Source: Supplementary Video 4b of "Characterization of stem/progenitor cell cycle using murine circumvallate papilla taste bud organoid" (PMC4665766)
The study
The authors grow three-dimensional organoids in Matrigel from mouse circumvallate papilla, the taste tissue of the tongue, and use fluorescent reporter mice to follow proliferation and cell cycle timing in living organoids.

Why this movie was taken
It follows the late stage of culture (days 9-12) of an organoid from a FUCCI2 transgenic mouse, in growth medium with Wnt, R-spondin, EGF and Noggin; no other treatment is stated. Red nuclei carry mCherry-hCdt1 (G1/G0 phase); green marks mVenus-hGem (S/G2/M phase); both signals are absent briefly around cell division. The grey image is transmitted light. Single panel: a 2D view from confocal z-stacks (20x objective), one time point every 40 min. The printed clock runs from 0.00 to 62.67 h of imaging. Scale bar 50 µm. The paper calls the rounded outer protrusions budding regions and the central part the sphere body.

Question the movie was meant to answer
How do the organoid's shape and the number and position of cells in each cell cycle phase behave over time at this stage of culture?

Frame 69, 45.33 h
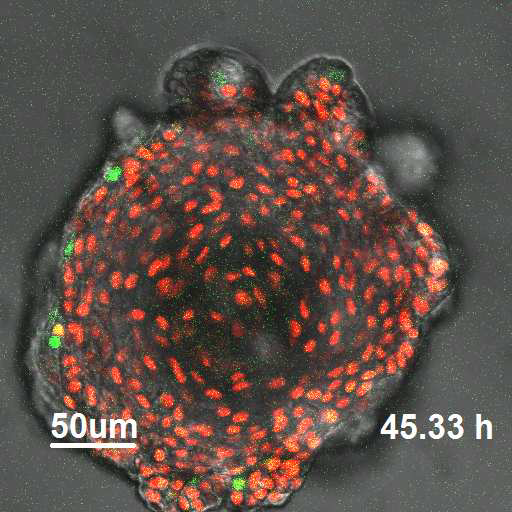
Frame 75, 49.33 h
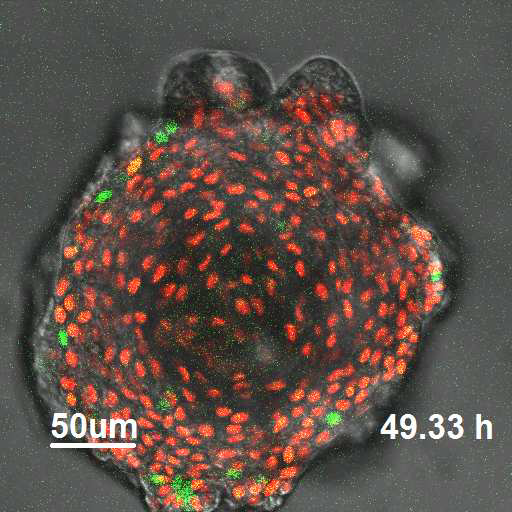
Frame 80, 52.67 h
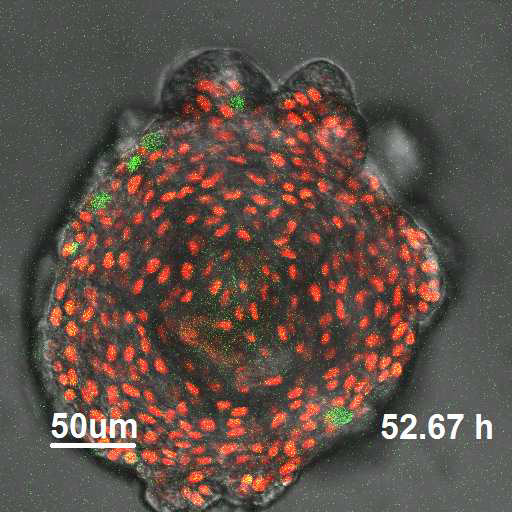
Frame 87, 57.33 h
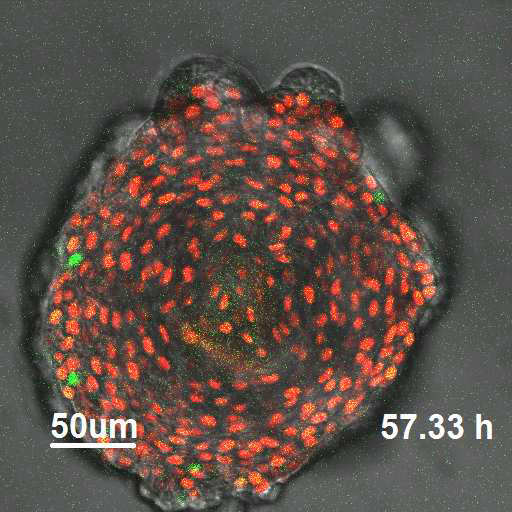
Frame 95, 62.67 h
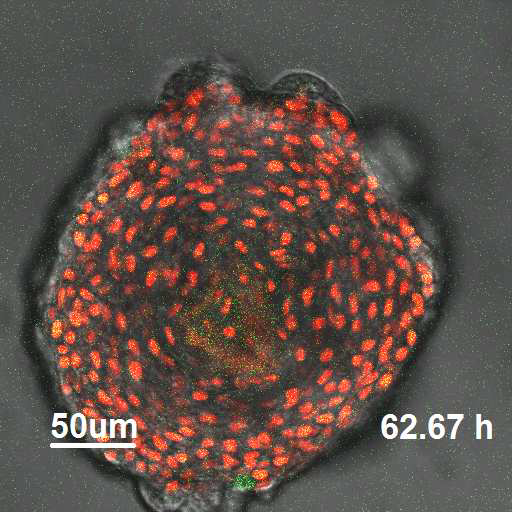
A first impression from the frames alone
The core haze starts focally beside one or two blurred nuclei, and its two reporter signals occupy partly different zones. Seen: the haze does not rise evenly through the core. A weak mixed signal surrounds one or two blurred nuclei at the lower-left core margin by about 46-48 h. By 51-53 h it forms a crescent running from there toward the lower right. The hCdt1-channel signal is strongest in this crescent, while the upper and central core shows more diffuse hGem-channel signal. A diffuse nucleus stays at the crescent's left end. The surrounding body shows no such haze. Inference: a focal start suggests that a few cells lost nuclear confinement of the reporters or keratinised, and that this then spread. Uniform background or general necrosis would not predict a focus. One autofluorescent substance would predict the same channel ratio throughout, although unequal scattering or mixed debris could change that ratio. Signal lying outside the plane could also have moved in.

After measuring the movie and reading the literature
Core glow appears as organoid centre pulls inward
In the one late-stage taste organoid that could be examined, a faint glow with two differently coloured zones appears in the core, first off-centre, while the core's nuclei draw together, so the glow may have been carried into view rather than spreading from a few leaking cells.

What could not be tested comes first: there is one late FUCCI2 organoid, one displayed plane, no reporter-negative control and no death or keratin stain. Cause is therefore open.

The haze itself is real. With nuclei masked, both colours rise in the core and hardly in the surrounding body, while the corner is flat. It is not blurred red nuclei: at equal red it carries over twice the green of the annulus. Red starts off-centre, at the lower left: 9.0 against 6.4 above and 5.0 lower right in frames 69-75. The two colour zones also hold up. Red is higher and green fraction lower in the lower core in 8 of 8 early and 9 of 9 late frames, and the upper core has more green but less red than the lower right, which a display cut-off on one ratio cannot produce. These measurements favour the reader. Two go against: a weak core-wide green rise came before the crescent, and green was about equal above and lower left at frames 69-75.

The reader missed that the core is moving. Among nuclei followed through frames 74-81, 80 of 91 pairs moved closer (14 nuclei; median ratio 0.88), against 62 of 135 in the baseline (17 nuclei; 1.00). Contraction peaks at about 5 % of area per frame, and a synthetic shrink was recovered. The 3D movie of the same stack agrees. The core brightens in transmitted light at that time, with surroundings unchanged. Poor continuity of nuclei in this window, 14 of 24, suggests vertical movement too.

Green rises with contraction (smoothed r -0.69 within frames 66-95), but unsmoothed r is only -0.31. Red does not follow it in that window (r 0.02) and keeps rising afterwards. Contraction would give perhaps 2.5-fold concentration against 6-fold brightening (inference). So I favour, at about 50 %, core material carried into view and condensed, plus a separate red component; local breakdown that spreads remains a serious rival at about 28 %.

The paper does not report the haze or contraction in the passages and figures seen; Fig. 5f counts nuclei and Fig. 7 tracks proliferative cells. Supplementary Fig. 5 shows a pink-staining centre, and lingual organoids are known to make a central stratum corneum (PMC4783902). The substance is probably ordinary; what is left as new is its timing beside a measured core contraction, in 1 organoid.

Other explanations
1. First reader's model, local loss of nuclear confinement or keratinisation that spreads in the plane (about 28 %). For: lower-left red start, two colour zones, red rise uncoupled from contraction rate. Against: core-wide green came first; tissue is moving when the crescent appears; I did not see a nucleus empty, and did not follow single nuclei for it quantitatively.
2. Pure entry from neighbouring planes, material unchanged (about 17 %). For: z-steps 3-5 um, poor nuclear continuity at frames 74-81. Against: no global focus jump (annulus frame-to-frame correlation 0.95-0.98). Local vertical movement is not excluded.
3. Blurred red nuclei only (under 3 %): at equal red (20-30), green is 16.0 in the haze region against 6.8 in the annulus.
4. Detector, gain or display drift (under 2 %): corner and ring flat.
One uniform autofluorescent substance with a fixed ratio does not fit the early zones; it survives only with colour-dependent attenuation or a second signal. Autofluorescence as such is not excluded.

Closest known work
Nearest opened: PMC4783902 (passages). Mouse lingual organoids: concentric cells, inferred inward movement, stratum corneum in the centre by H&E and EM. Same: central keratinised core in tongue epithelium. Left as new: time course of a two-colour core haze with measured core contraction, in one organoid.
PMC4665766 (source, opened): lumens and pink centre; no haze or contraction.
Abstracts in search only: PMC8184862, nuclear removal in skin keratinocytes, no organoid; PMC8741212, tumour spheroid structure, nutrient-limited; PMC11999871 and PMC7903752, lumen or shape dynamics of other organoids, not stratified cores.

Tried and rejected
Global focus jump, gain drift, repeated frames: not found. Blurred nuclei as source: rejected. My own earlier idea that a red black-level cut-off could explain the colour zones: rejected by a check. One-ratio fit residuals repeat across odd/even frames (0.95, 0.93), but those share nuclei and mask. Dense-flow radial velocity showed no inner/outer difference (about -1.3 px/frame in both); it disagrees with the linked-nucleus gradient only in radial profile, and does show inward motion. Whole-organoid collapse: not seen, rms radius 140.7 to 137-141 px. Haze in the 3D rendering: hidden.

